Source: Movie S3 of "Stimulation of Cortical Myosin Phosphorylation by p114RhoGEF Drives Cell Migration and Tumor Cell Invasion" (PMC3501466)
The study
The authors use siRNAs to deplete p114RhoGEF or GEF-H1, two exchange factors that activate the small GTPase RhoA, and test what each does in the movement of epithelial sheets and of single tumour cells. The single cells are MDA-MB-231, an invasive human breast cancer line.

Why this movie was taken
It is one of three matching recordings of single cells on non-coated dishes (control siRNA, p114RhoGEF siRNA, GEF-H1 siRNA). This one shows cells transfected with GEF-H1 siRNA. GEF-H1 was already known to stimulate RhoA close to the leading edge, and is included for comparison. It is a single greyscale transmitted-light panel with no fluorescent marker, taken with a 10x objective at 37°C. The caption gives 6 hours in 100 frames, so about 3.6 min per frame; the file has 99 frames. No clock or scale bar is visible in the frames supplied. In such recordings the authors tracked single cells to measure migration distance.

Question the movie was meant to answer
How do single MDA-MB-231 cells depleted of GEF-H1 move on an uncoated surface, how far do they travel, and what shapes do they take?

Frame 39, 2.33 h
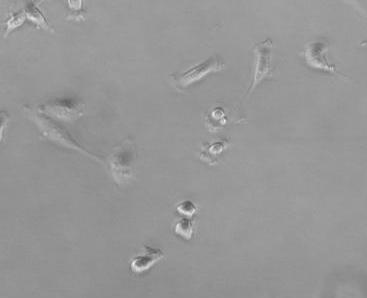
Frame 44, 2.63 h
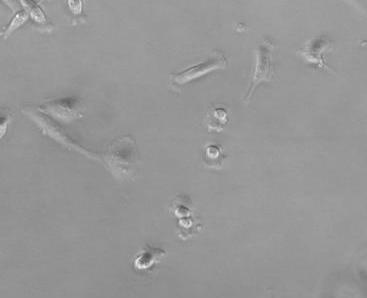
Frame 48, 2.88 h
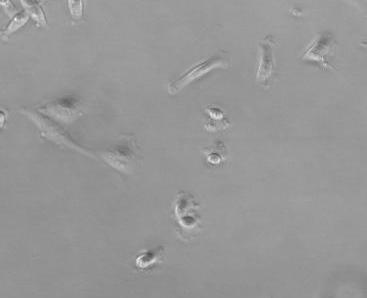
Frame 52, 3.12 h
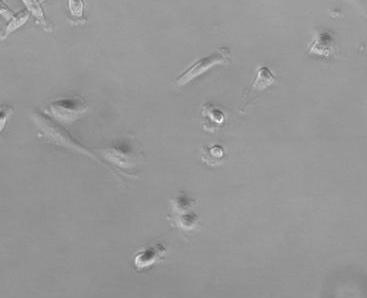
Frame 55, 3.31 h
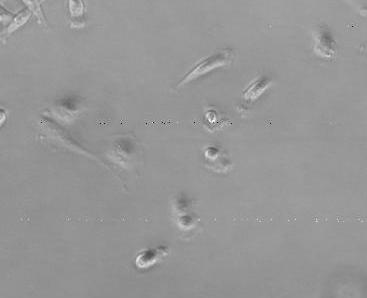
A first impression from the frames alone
Daughters merge into one outline and their bodies move closer before parting: possible furrow regression (binucleate cell) rather than only late abscission. Seen: after cleavage two distinct refractile bodies abut. From about 2.88 h they lie inside one low outline with no steady gap. By eye the two dark bodies come closer from about 3.06 h to 4.1-4.4 h, then move apart again to 6.00 h. From about 5 h the unit looks like one elongated cell with a small fan at each end. Known: GEF-H1 has been implicated in RhoA control during cytokinesis. Inference: the furrow may have partly or fully reopened, leaving two nuclei in one cytoplasm. The notes considered delayed abscission or adhesion but not regression. Against it, a bright line sometimes separates the dark bodies around 3.9-4.1 h, and two well-adhered sisters could look the same. This is one division, and knockdown is not shown in this cell.

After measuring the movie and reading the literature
Sister cells pull together again after dividing
After one cancer cell treated to remove GEF-H1 pinched in two, its halves drew back together under one outline and had not separated when the movie ended, but divisions in control movies drew together in the same way, so the picture cannot say whether the division failed.

The test that would settle this, a membrane or nuclear marker, cannot be run: the movie is unmarked and the cell is about 25 pixels wide. What follows is what can be said without it.

One MDA-MB-231 cell in the GEF-H1 siRNA recording rounds up and is cleaved at 2.27 h. Its halves then seem to melt back together. The first reader asked whether the furrow had reopened, leaving two nuclei in one cell.

The movements are real, in this 1 of 1 division. The dark bodies are 17.9 px apart at about 3 h, 13.7 px at about 4 h and 20.4 px at the end, with tracker noise near 0.3 px and the same course under five settings. From 2.8 h they lie in one outline that never separates; by 6 h it is a stretched shape with a fan at each end.

Drawing together is not a sign of regression here. Of five divisions followed in other movies, four recompact after cleavage. In control S1 the daughters press together with the same waist ratio (0.75-0.90), then walk away as two cells 1.5 h after cleavage. In S6, a GEF-H1 siRNA cell in Matrigel, the lobes go from 15.2 to 9.3 px, look like one cell, then part to 39.5 px. In control S4, two divisions recompact, and one looks like a single spindle for about 3.8 h (by eye).

Some measurements go the other way. This pair outlasts both timed separations (3.7 h against 1.5 and about 1.7 h), its waist does not narrow to the 0.56-0.66 seen in S1 before parting, and no line crosses it at the end. The S4 units were never resolved into two cells, so they could be failures too. An incomplete line between the bodies at about 3.7-4.3 h favours two cells but does not cross the whole width.

I favour apposed, perhaps still tethered sisters (about 60%) over regression (about 35%); these weights are judgement. No effect of GEF-H1 is tested: knockdown is not shown in this cell and the other followed GEF-H1 siRNA division separated.

The source paper uses these recordings for migration and shape, and none of the text or the six figures opened mentions division. The nearest opened paper, PMC6461807, already reports more binucleated bronchial cells after GEF-H1 silencing. At most, one unmarked example in another line would be new. A decisive follow-up would film membrane and nuclear markers for at least 10 h after cleavage and count failures per division in control, GEF-H1 siRNA and rescued cells.

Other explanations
1) Furrow regression or a broad cytoplasmic bridge, giving a binucleate cell (about 35%). For: one spindle-shaped outline with a fan at each end, cytoplasm filling the gap, no waist, no separation in 3.7 h; GEF-H1 silencing raised binucleation in bronchial cells (PMC6461807). Against: approach and shared outline occur in divisions that succeeded (S1, S6); long single outlines occur in control S4; a partial line was seen after the merge; no nuclear or membrane marker. A causal role of GEF-H1 loss is a further, untested step: knockdown is not shown in this cell, the other followed GEF-H1 siRNA division (1 of 1) separated, and spontaneous failure is possible in a tumour line.
2) One sister lying partly over the other without failed cleavage: counted within the leading explanation.
3) Tracking, focus, drift or compression artefact (under 5%): five tracker settings agree and no frames are repeated. Compression and low resolution do limit the boundary test.

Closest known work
PMC6461807 (opened): GEF-H1 silencing in HBEC-3 bronchial cells increased the proportion of binucleated cells without changing persistent midbodies; co-depletion with RASSF1A increased attached daughter cells; RASSF1A-depleted cells could fail abscission and keep broad cytoplasmic bridges. Same: GEF-H1 siRNA with binucleation or attached daughters as outcome. Differs: bronchial epithelial cells, and for GEF-H1 alone the text gives proportions, not a film of one division. Left as new: at most one unmarked example in MDA-MB-231. PMC10185344 (abstract only): ROCK inhibition causes binucleation through cytokinesis failure in BRCA2-deficient cells. PMC3382615 (abstract only): SK1 targeting compromises cytokinesis in carcinoma cells including MDA-MB-231. A 2007 report on GEF-H1 and RhoA in cytokinesis is recalled from memory; it was not found and not tested.

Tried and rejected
Outline/waist as a test for regression: rejected, since the control pair that later separated gave one component and ratios of 0.75-0.90. Two-cluster lobe distance in S1 over a fixed box: rejected because a neighbour entered the mask; the restricted version is used only outside frames 75-82, and on the main movie it shows a weaker dip (19.5 px at frame 52 to 16.3 px at frame 64, 25.2 px at frame 99). Brightness of the gap between bodies (about -6 to 0 at frames 61-65, then rising): not used as a membrane signal because it changes with spacing. S5 as a match for long contact: dropped, because its daughters are visibly two bodies in a V. Micrometres: not used, since the movie has no scale bar and the Fig. S2 bar implies improbably small cells. A second apparent division at top left is two neighbouring cells, not a division.

